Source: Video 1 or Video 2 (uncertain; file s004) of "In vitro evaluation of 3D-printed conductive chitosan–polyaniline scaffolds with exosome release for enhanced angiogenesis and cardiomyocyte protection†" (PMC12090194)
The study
The authors print scaffolds from chitosan (CS), with or without the conductive polymer polyaniline (PANI) and with or without exosomes from bone marrow mesenchymal stem cells. They grow HL-1 cells, a mouse cardiomyocyte line, on them and test how the cells behave.

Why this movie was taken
It belongs to the observation of HL-1 cells on conductive and non-conductive scaffolds. The frames are greyscale transmitted light with no fluorescent marker, which fits the paper's phase contrast recordings (Leica DMi8) rather than its Fluo-8 calcium movies. By file number it would be Video 4, a calcium movie, so the numbering does not match the image. Which scaffold is shown, CS–PANI or CS without PANI, is not certain. There is a single panel. No clock or scale bar is visible; frame interval and scale are unknown. The movie appears to be a screen recording: the logo at lower right of the first frame belongs to the recording software.

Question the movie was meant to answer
Do the HL-1 cells on this scaffold show contractile movement or not, and if so, where in the field and with what timing?

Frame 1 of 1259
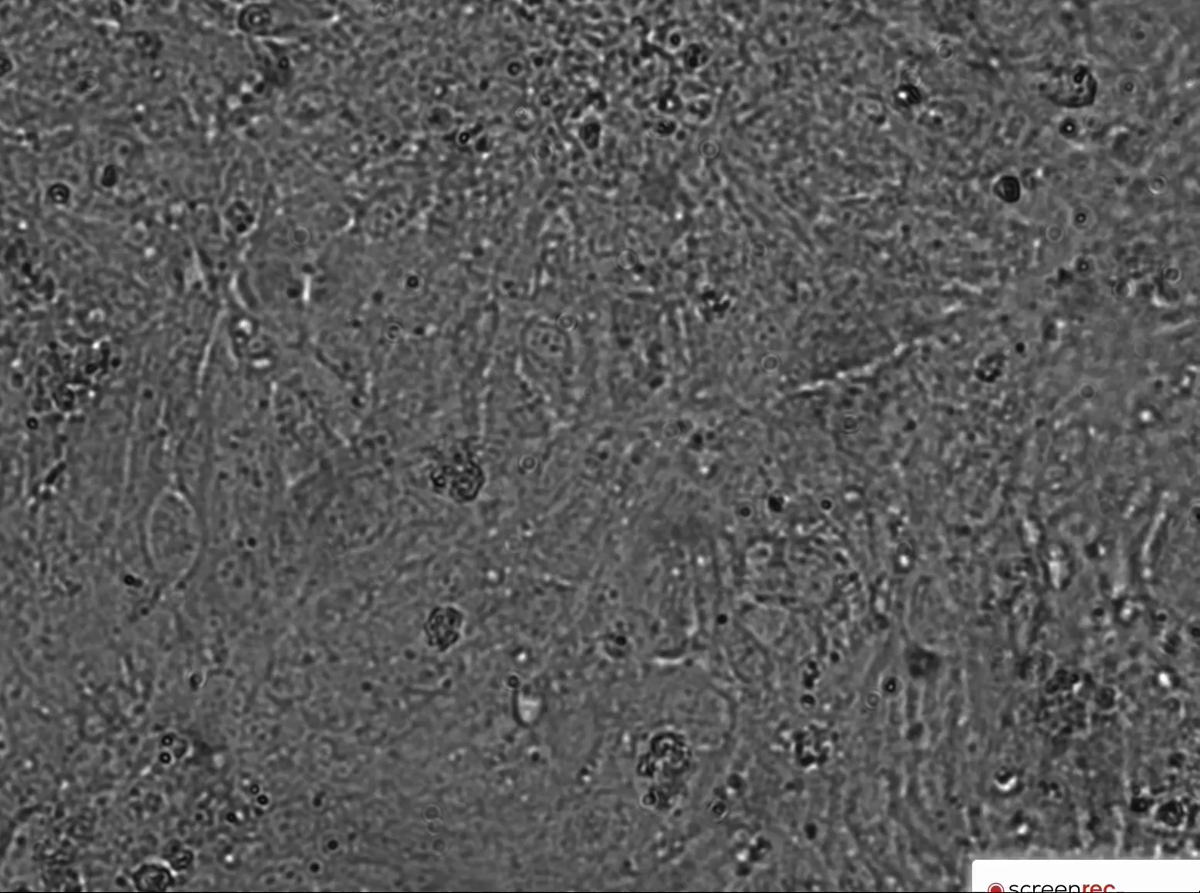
HL-1 cells are mouse atrial-derived cardiomyocytes that can divide and still beat, and here they appear to form a nearly continuous, flattened layer. In HL-1 cultures generally, spontaneous depolarisation opens L-type calcium channels, the calcium that enters triggers release from the sarcoplasmic reticulum through ryanodine receptors, and actomyosin shortens until SERCA pumps the calcium back. Connexin gap junctions pass the depolarisation to neighbours, so a dense, well-connected layer can beat together. The experiment asks whether cells on this scaffold do so; conductive polyaniline, if present, might help couple separated groups electrically.

The cells look spread and attached: their edges are faint, several run as long, roughly parallel processes, and one spindle-shaped outline tapers at both ends, either a cell body or a large nucleus. Alignment is local, changing between neighbouring patches, so any shortening would probably pull in different directions across the layer. Compact granular clusters and dark, refractile spheres lie among the flat cells; these are probably rounded or dying cells, vesicles or debris, though scaffold material could contribute to the texture. Without labels, neither sarcomeres nor calcium can be read. A single frame cannot separate resting from contracted cells, so beating would have to appear as repeated, reversible displacement of these cell edges and granules.

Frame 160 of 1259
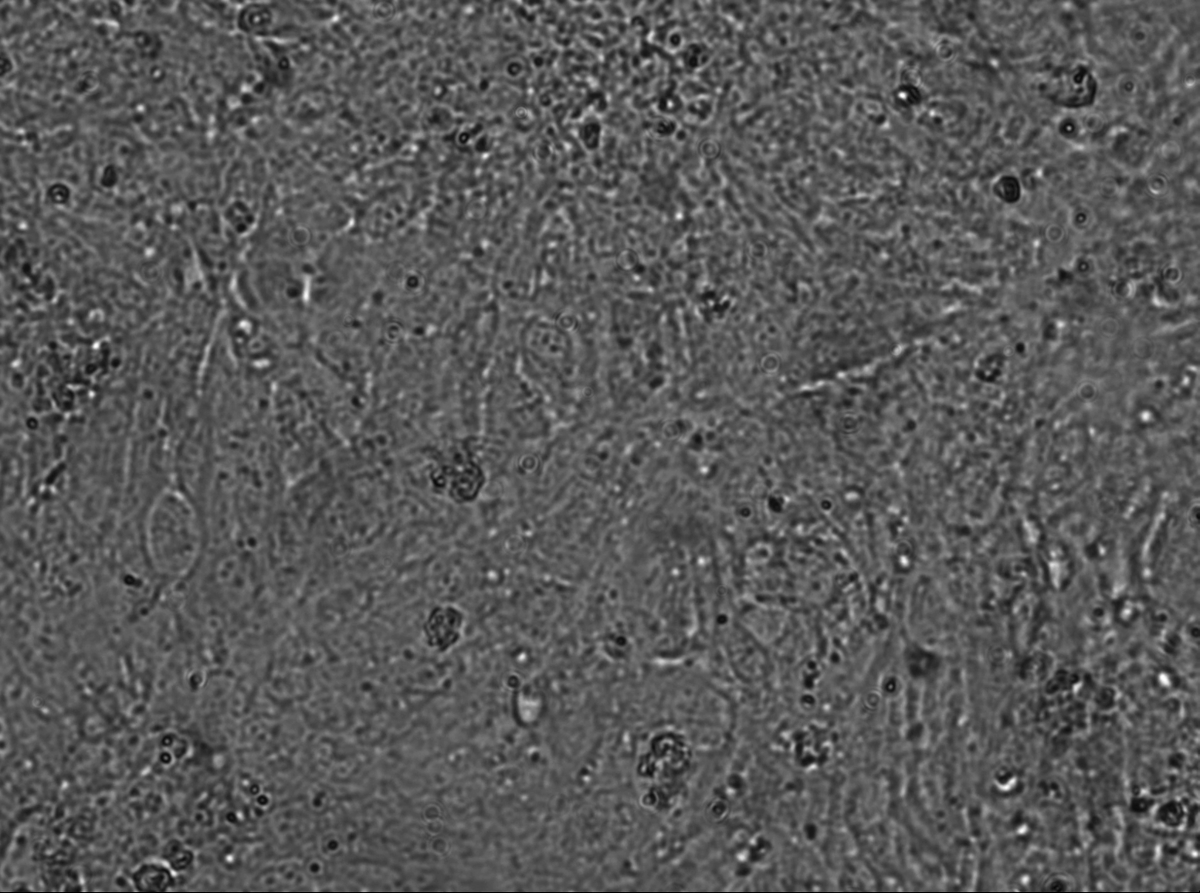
The HL-1 layer shows no visible contraction over this interval. The spindle-shaped outline and its tapering ends, the long parallel processes above it and the nearby granular clusters keep the same spacing, with no local displacement that builds and then reverses. The one regular movement is a rigid shift of the whole field, about a fiftieth of a granule's width every 36 frames or so; it is equal in every cell and cluster, so it is vibration of the sample and not beating, which would pull some cells more than others.

This stillness could mean that the cells are electrically quiet, or that they fire calcium transients too weak, or acting on myofibrils too sparse, to move the membrane visibly; unlabelled images cannot separate these. A very brief twitch that relaxed fully between the moments compared is also possible, so this does not yet rule out beating. The cells also neither migrate, round up nor detach, so the layer stays attached, but the unknown frame interval means this may cover only a short time.

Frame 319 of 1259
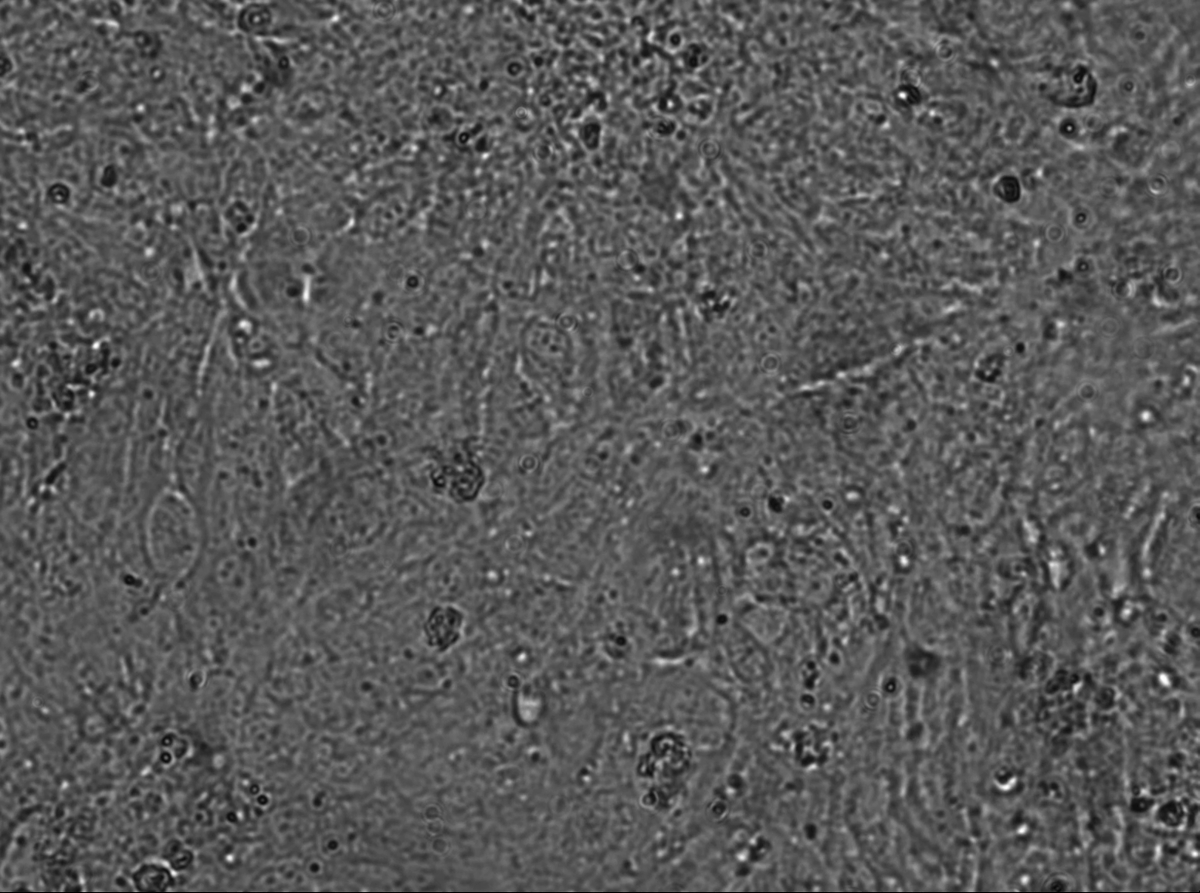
The HL-1 layer still shows no visible contraction. The long bright cell edge, the spindle-shaped outline and the parallel processes around the granular clusters keep their shape and spacing throughout the interval. The fine granules inside the spindle-shaped outline and in the vesicle-rich cell do slowly change their arrangement, and the change adds up over the interval instead of reversing. Since the edges around them stay put, this is movement of material inside the cells, not shortening.

This continued stillness makes a sustained contracture or slow, progressive shortening in this field unlikely, and weakens the case for frequent, strong beating, since several moments spread over the interval would probably have caught some cells displaced. Rare or very brief twitches could still fall between them. The layer also stays spread and attached, so the lack of movement does not come with any visible detachment or collapse. Whether the cells fire calcium transients without moving, and whether the scaffold influences this, cannot be told from unlabelled images of one field.

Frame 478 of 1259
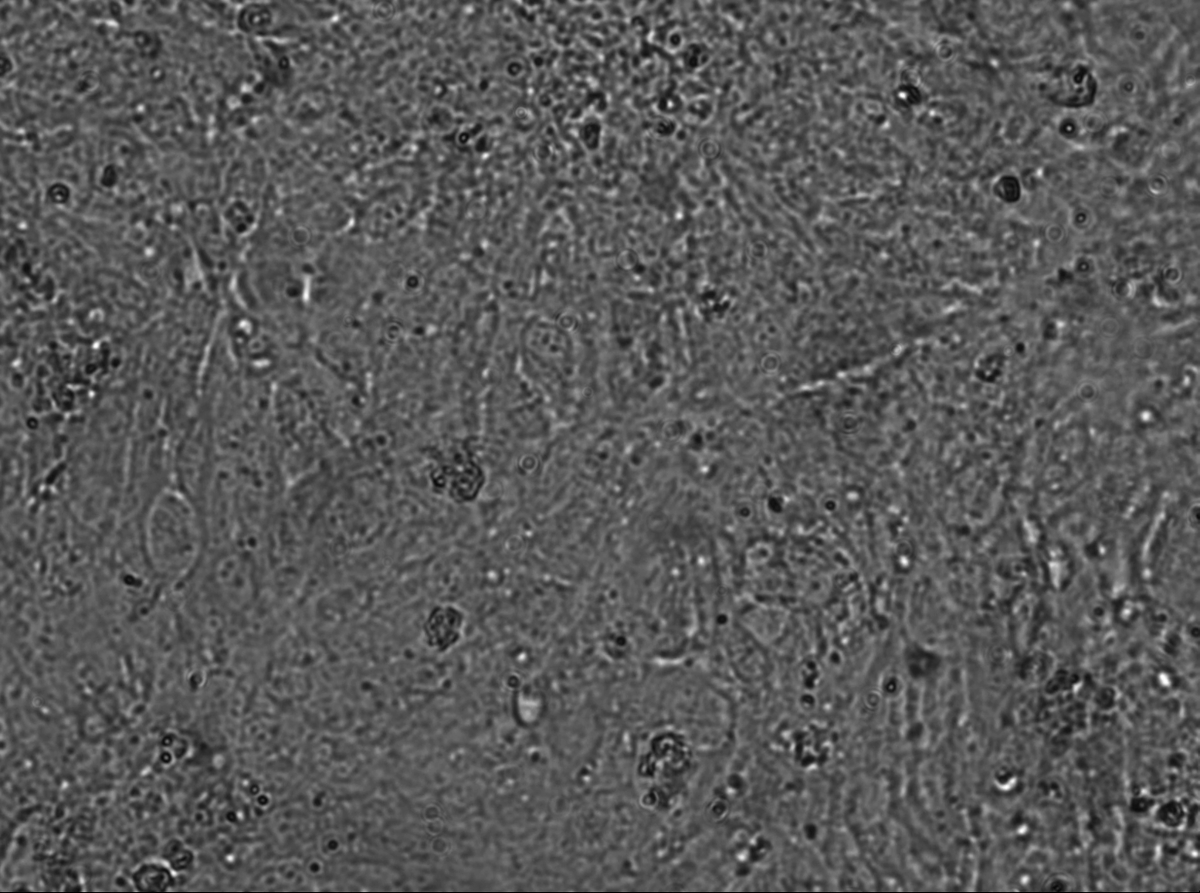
The HL-1 layer still shows no visible contraction. The long cell edge, the spindle-shaped outline and the parallel processes beside the granular clusters hold their positions and spacing, with no shortening that builds and relaxes. A single-frame jump near frame 361 moves the whole field rigidly, so it is a knock to the sample and not a twitch.

What changes is local and small: fine granules rearrange within the cells, and a round dark granule between the long edge and the vesicle-rich cell moves by about a quarter of its own width, mostly after frame 400, while the adjoining membranes stay put. A contracting cell would pull its edge, granules and attached neighbours together, so this independent shift fits vesicle movement or Brownian motion better. If it is transport, the cells are probably metabolically active but mechanically quiet. The longer stillness further weakens the case for regular, strong beating here, but brief twitches between the compared moments and calcium transients without movement remain possible.

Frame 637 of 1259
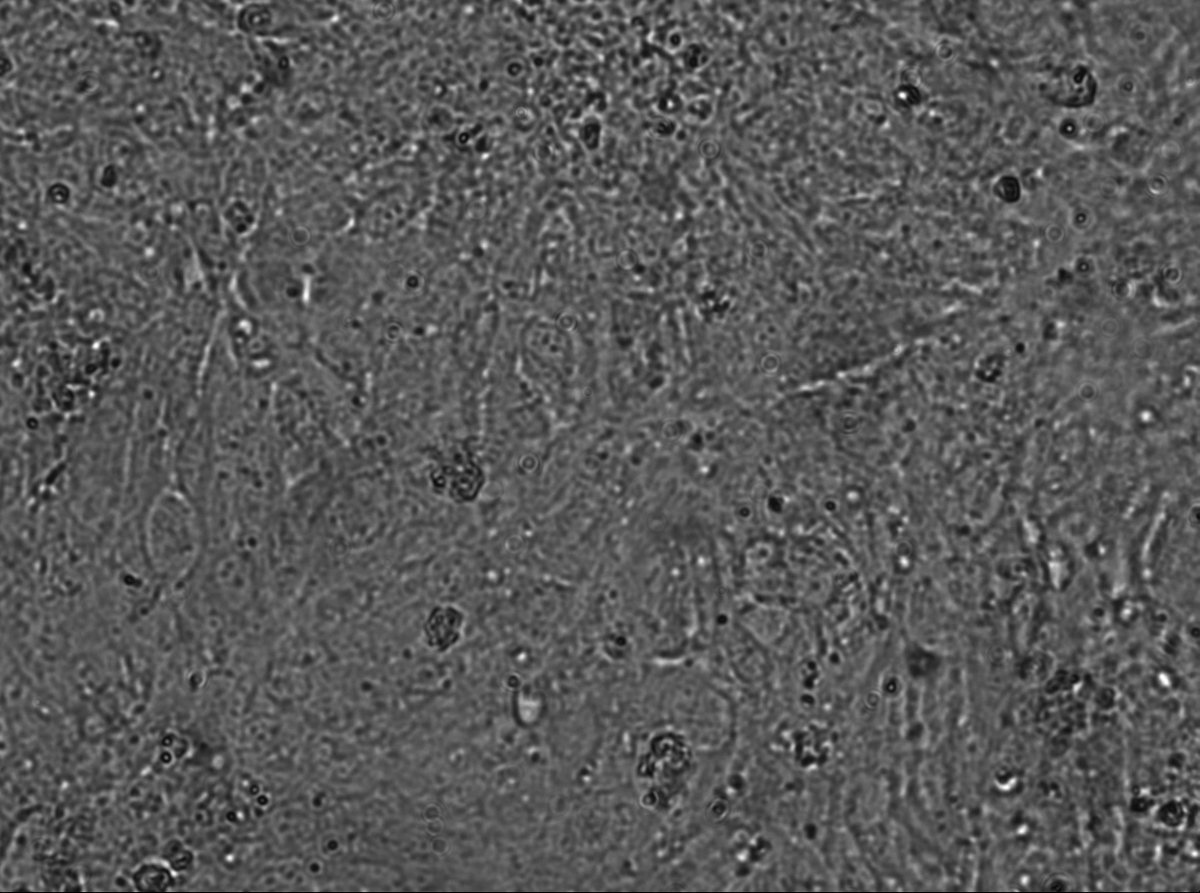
The HL-1 layer remains mechanically quiet at about the midpoint of the recording. The vesicle-rich cell, the curved membrane edge of its neighbour and the short parallel processes between them keep their spacing at every moment compared, as do the spindle-shaped outline and the long cell edge farther away. Shortening in even one cell should tug on attached neighbours, yet no local or shared displacement appears.

The dark granule that shifted between the long edge and the vesicle-rich cell stays at its new place and does not return, so that shift was a real displacement, not flicker or passing jitter. Finer granules in the vesicle-rich cell also go on rearranging slowly, without a common direction. This shows that material inside or on the cells is free to move, but it could be Brownian as well as motor-driven, so metabolic activity remains unproven. The spread, attached shape shows that adhesion persists, but not that the cells are excitable. Sparse myofibrils, absent pacemaking or weak calcium release could each explain the quiet, and brief twitches between the sampled moments are still possible.

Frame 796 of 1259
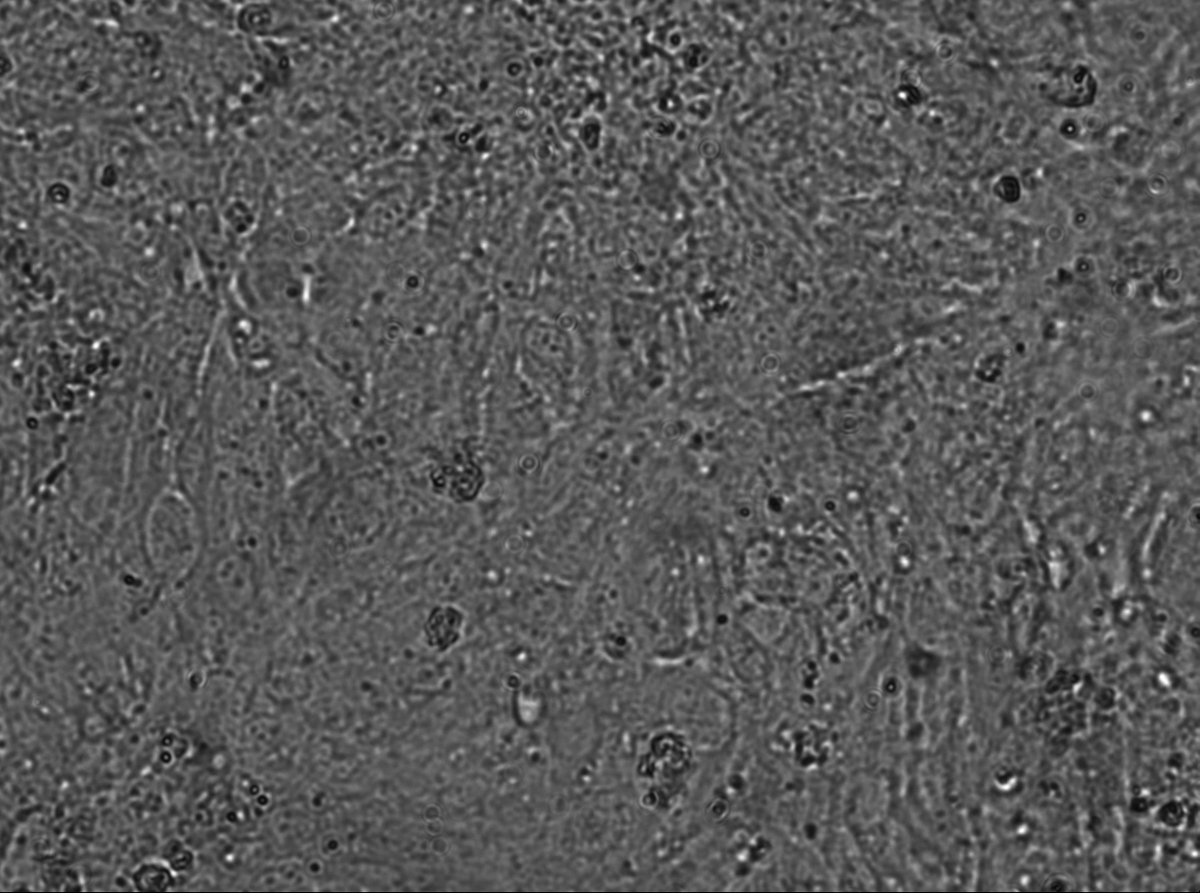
The HL-1 layer still shows no visible contraction. The spindle-shaped outline, the fine processes running into its upper end and the granular cluster beside it keep their shape and spacing at every moment compared. The small dark granules at its lower tip, which even a weak pull along that cell's axis should move, also stay put. Inside the outline, however, the fine grains gradually change their arrangement. Such mobile contents fit a cell body with organelles slightly better than a bare nucleus, though cytoplasm lying over a nucleus would look the same, and the fixed outline shows that this is not shortening.

With about two-thirds of the recording covered, regular strong beating in this field is now unlikely, although a brief twitch between the moments compared could still be missed. One further possibility is that the cells develop force without shortening much, because firm adhesion to the substrate and to neighbours resists them. Quiet electrical activity or sparse myofibrils would look the same here, and only a calcium or voltage signal could separate them.

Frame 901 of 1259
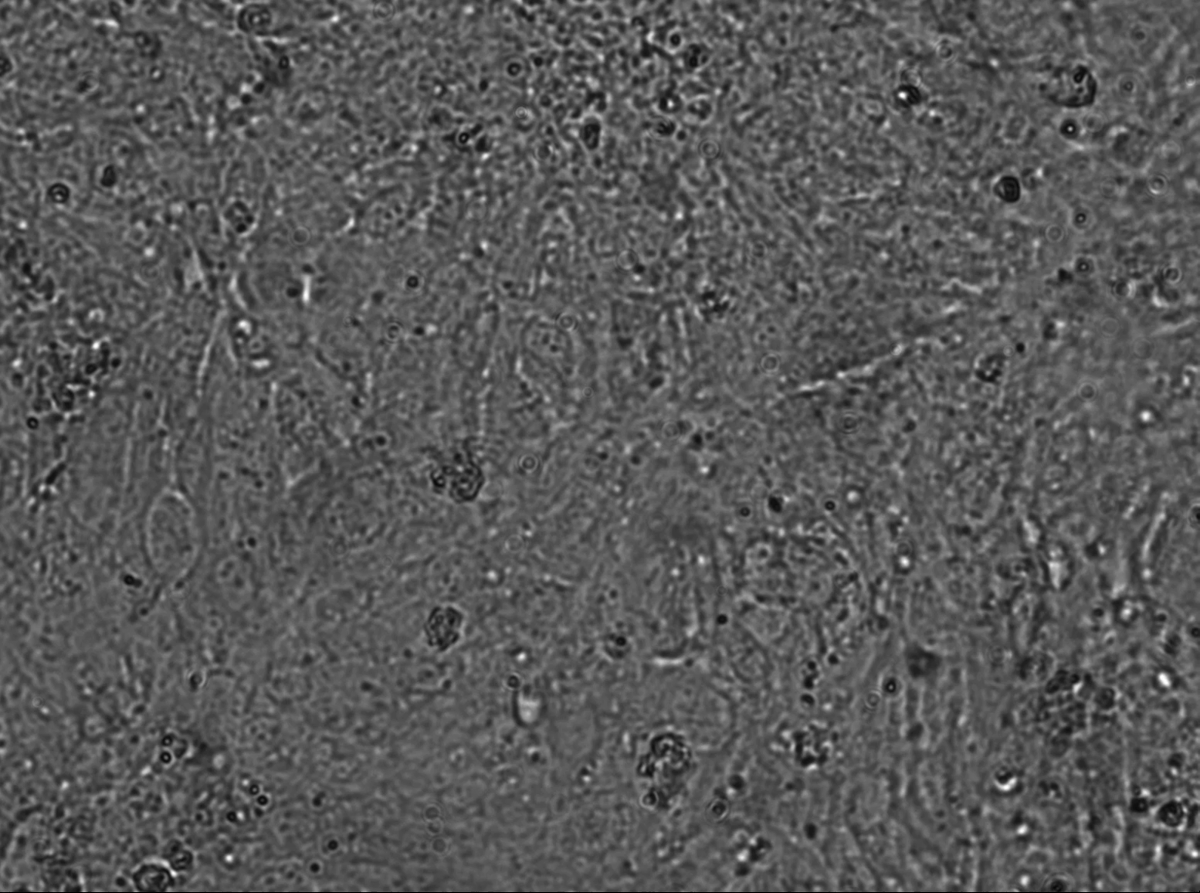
The HL-1 layer stays mechanically quiet, with no visible contraction in this interval. The spindle-shaped outline, the processes running into its upper end and the small granules beside it keep the same spacing at every moment compared, as do the long cell edge and the granular clusters farther off. The slow rearrangement of granules inside the cells continues: a dark granule just above the row beside the vesicle-rich cell creeps by about a sixth of its width while its neighbours hardly move. A pull from the cell would have carried them together, so this is not shortening.

The cells also do not drift, retract or round up, so their attachments hold, and there is no sign of a slow rise in resting tension. Regular beating could hide only if each beat fell between the moments compared, which becomes less likely as the quiet intervals add up; a rare twitch still could. The stillness does not tell whether the cells lack pacemaking, release too little calcium or have too few organised myofibrils.

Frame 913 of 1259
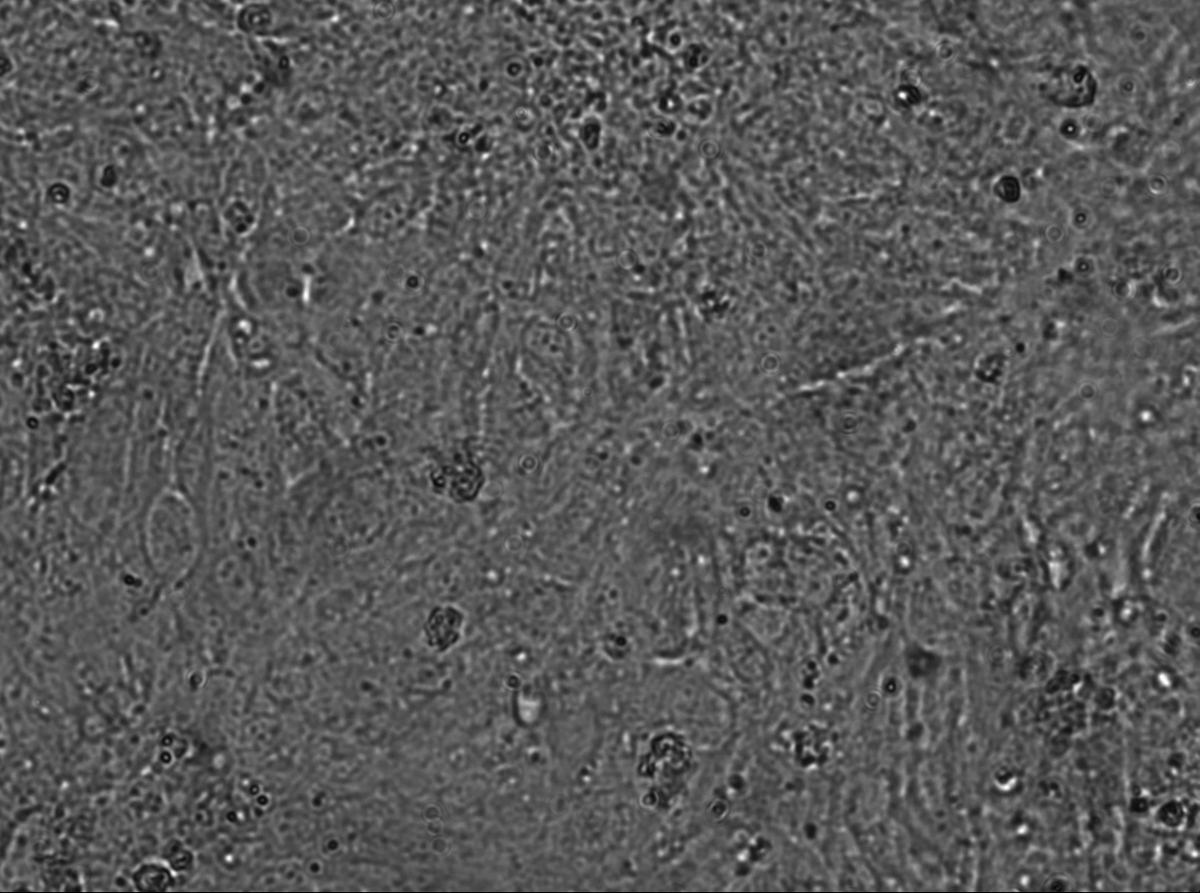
The HL-1 layer stays mechanically quiet through this short, closely followed stretch. In the flat cells between the two compact granular clusters near the middle of the field, the clusters, the beaded process above the upper one and the bright membrane edge beside the lower one keep their spacing from moment to moment. The spindle-shaped outline and the long cell edge also hold still, and the faint texture changes are only flicker.

These moments lie only two to four frames apart, so a twitch here would have had to shorten and relax within that gap to be missed. That weakens the idea that brief beats slipped between samples, but only for this stretch: with the frame interval unknown, twelve frames could fall entirely within the pause between two beats of a slow rhythm. The stillness still does not separate absent pacemaking from weak excitation–contraction coupling.

